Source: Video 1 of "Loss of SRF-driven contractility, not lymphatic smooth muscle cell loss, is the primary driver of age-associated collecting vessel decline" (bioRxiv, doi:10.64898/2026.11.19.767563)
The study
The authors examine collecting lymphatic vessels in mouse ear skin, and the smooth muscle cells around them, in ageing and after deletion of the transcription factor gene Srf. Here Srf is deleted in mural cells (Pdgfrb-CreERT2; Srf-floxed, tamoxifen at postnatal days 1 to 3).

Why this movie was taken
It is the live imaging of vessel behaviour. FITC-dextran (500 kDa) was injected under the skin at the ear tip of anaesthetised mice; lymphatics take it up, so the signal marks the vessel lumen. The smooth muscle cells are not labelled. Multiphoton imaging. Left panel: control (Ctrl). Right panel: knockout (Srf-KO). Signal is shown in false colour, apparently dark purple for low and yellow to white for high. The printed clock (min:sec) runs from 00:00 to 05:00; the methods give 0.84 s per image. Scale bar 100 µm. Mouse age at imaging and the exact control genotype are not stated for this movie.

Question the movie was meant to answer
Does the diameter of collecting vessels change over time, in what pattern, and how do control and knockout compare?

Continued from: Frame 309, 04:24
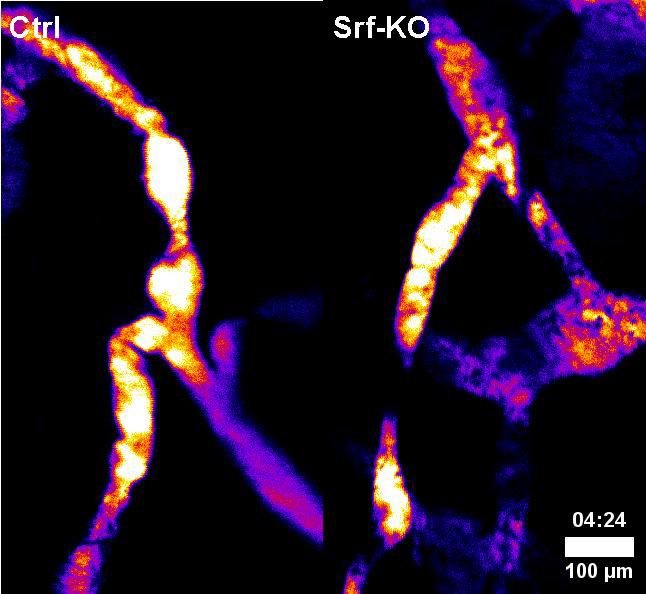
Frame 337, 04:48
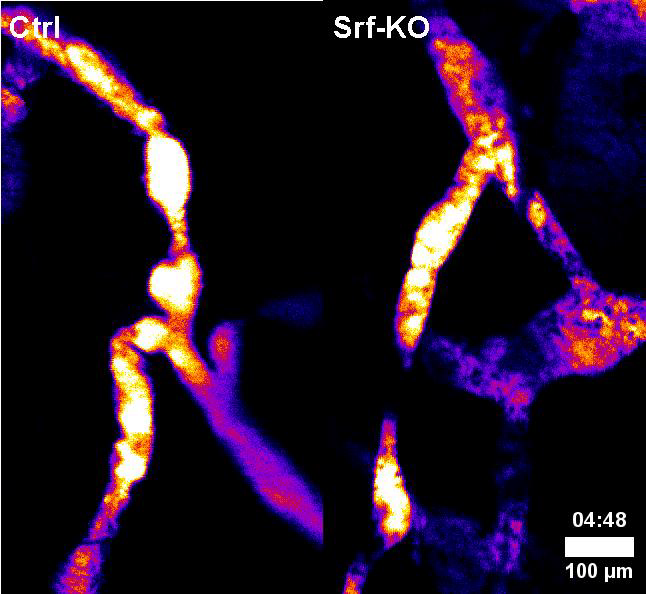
The control vessel completes one stroke and begins another. From about 04:31 the trunk below the heart-shaped bulge narrows by about 13%, tightest at 04:34, and is largely refilled by 04:40. The descending branch narrows by about 10% in the same beat, among its strongest, so a shallow trunk stroke does not mean a weak beat everywhere. From about 04:46 the trunk contracts again and by 04:48 has lost about 18%, with the bulge, diagonal branch, descending branch and neck narrowing and the upper chamber drawing in by about 2 µm.

These beats follow at about 16-second spacing, so the faster rhythm holds at nearly 4 per minute. Stroke depth varies while timing stays regular, which suggests that the pacemaker and the force of each segment are set partly independently. The upper chamber narrows as the trunk does, the opposite of passive swelling by stroke pressure, so some excitation probably crosses the neck.

Beyond the junction, the dim diagonal branch brightens again during the squeeze. The knockout lumen and its gap remain unchanged, again without a detectable stroke.

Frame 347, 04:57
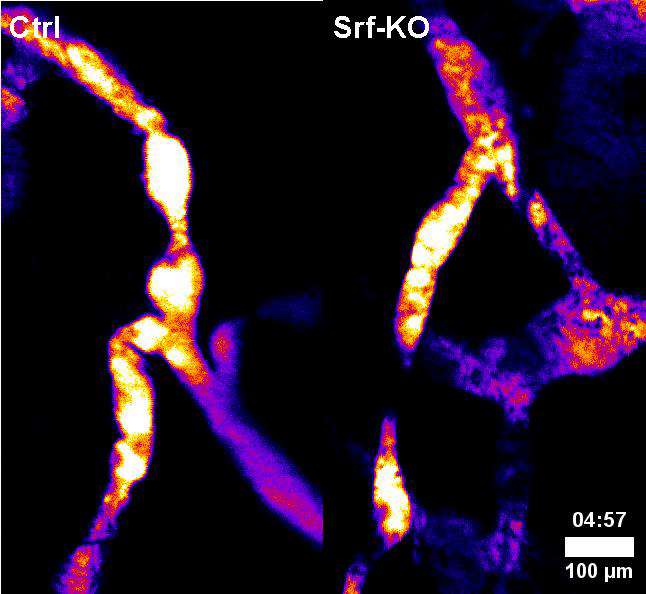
The control vessel relaxes and refills from the stroke at its tightest between 04:48 and 04:50. The trunk below the heart-shaped bulge regains half its lost width by about 04:52 and most of it by 04:55. The bulge, the descending branch and the start of the diagonal branch round out with it, and the neck re-widens by a few micrometres. Muscle tension probably falls as calcium is cleared, letting lymph pressure re-expand the wall.

The upper chamber widens by 2 to 3 µm as the trunk relaxes. The same in-step change accompanied most earlier beats, so it is more than noise and supports some excitation crossing the neck. The dim diagonal branch again fades beyond its side-branch junction without narrowing; lymph draining back or the tissue settling back in depth would both do this.

The knockout lumen and its gap remain unchanged. Through thirteen control trunk beats this vessel shows no detectable phasic pumping, as expected if SRF loss weakens lymphatic muscle, but one vessel cannot separate failed force from failed pacemaking or poor muscle coverage.

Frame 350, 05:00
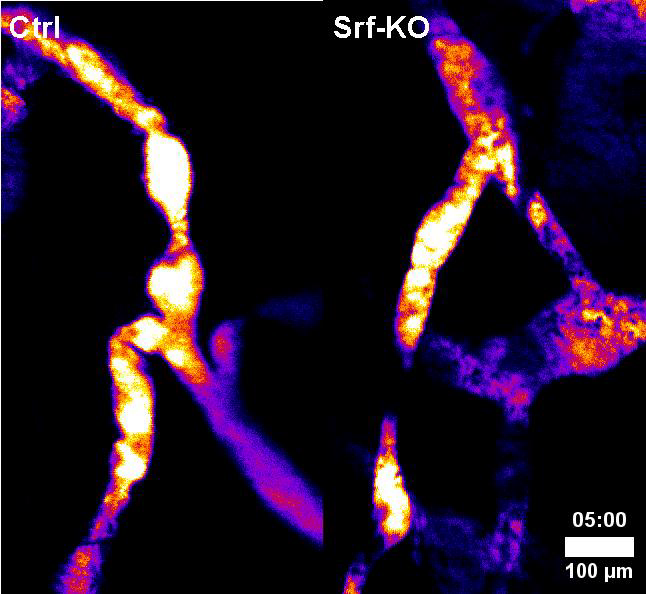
The control vessel stays relaxed and filled over these last 3 seconds: the trunk, heart-shaped bulge and diagonal branch hold the calibre they regained after the last stroke. The pacemaker is probably still recovering, since recent beats were about 16 seconds apart and this pause is only about 10 seconds old. The opening 37 quiet seconds remain the longest silence in the movie, so the pacemaker was slower, or held off, before the first beat.

The knockout lumen and its gap are unchanged too, but 3 seconds during a control pause adds no new contrast. Across five minutes, the control trunk made twelve clear strokes and one partial one, and its descending branch beat once alone; the knockout made none. This fits SRF supporting the contractile machinery that turns pacemaking into narrowing. In gut muscle, SRF loss also lowers L-type calcium channels and uncouples calcium signals between cells [PMC5289827], so excitation itself may fail too. Calcium signals, muscle coverage and more vessels would be needed to separate these. Neither panel measures net lymph flow, so pumping efficiency remains unknown.

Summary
Collecting lymphatics move lymph when smooth muscle rhythmically squeezes the endothelial tube and valves set the direction. The muscle was unlabelled, so dextran-filled lumen width reports its action. The control vessel rested for about 37 seconds, then its trunk, below the heart-shaped bulge, made thirteen beats, tightest at about 00:41, 00:57, 01:19, 01:46, 02:06, 02:30, 03:00, 03:15, 03:44, 04:00, 04:18, 04:34 and 04:49. Twelve narrowed it by 12–24% within about 3 seconds; the 02:06 beat was only a 4% dip. Recovery was slower, over roughly 4–8 seconds. In other work, calcium entry drives such shortening, and calcium removal with refilling ends it. The bulge, the first part of the diagonal branch, the neck and, weakly, the upper chamber joined most strokes. The descending branch usually fired too, but sometimes alone or not at all. The knockout lumen kept its calibre and its tracer gap for five minutes.

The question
Yes, the control collector's diameter changes over time, in brief contractions about 2.6 per minute over the whole movie. Peaks were 15–29 seconds apart once beating began, mostly about 16 seconds apart in the last two minutes. The filled trunk at 00:00, 01:27, 02:39 and 05:00 against the narrowed trunk and bulge at 04:18 shows this. The knockout lumen looks the same in all five frames; its main segments varied by about 2% or less, with nothing beat-like. The movie clearly answers the question for these two vessels, but only partly for genotype: it shows one vessel each, and even control segments differ in activity. Loss of phasic pumping fits SRF driving contractile genes [PMC9348820], but silent pacemaking, poor muscle coverage or different filling pressure would look alike. In gut muscle, SRF loss also lowers L-type calcium channels [PMC5289827], so force and excitation may fail together. Resting tone and lymph transport were not measured.

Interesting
1. The control trunk and descending branch can fire separately. The branch beat almost alone at about 02:05 and alone at 03:31; the trunk beat alone at 03:44, while the branch bulged slightly near the branch point. Each probably has its own pacemaker, usually entrained through gap junctions. I am confident of the uncoupling, not its cause. Calcium imaging across the branch point, with and without gap-junction block, would test this.

2. The rhythm changed. After a silent opening and spacings often above 20 seconds, events came about every 13–17 seconds from 03:00, counting the branch beat at 03:31. Rising pressure speeds lymphatic pacemaking in other work [PMC12425481], but the resting trunk did not visibly widen. I am sure of the change, not its trigger. Calcium or voltage recording at controlled pressure would help.

3. The neck and descending branch steadily gained tracer, while the far diagonal branch and the knockout did not, so a general rise in detection is unlikely. The neck brightened abruptly at about 00:41 and 03:00, the two beats in which the collector beyond the upper chamber also squeezed. That segment probably pushed lymph into the neck, though a depth shift could contribute; confidence is moderate. Tracking a small tracer bolus with and without contraction blocked could separate these.

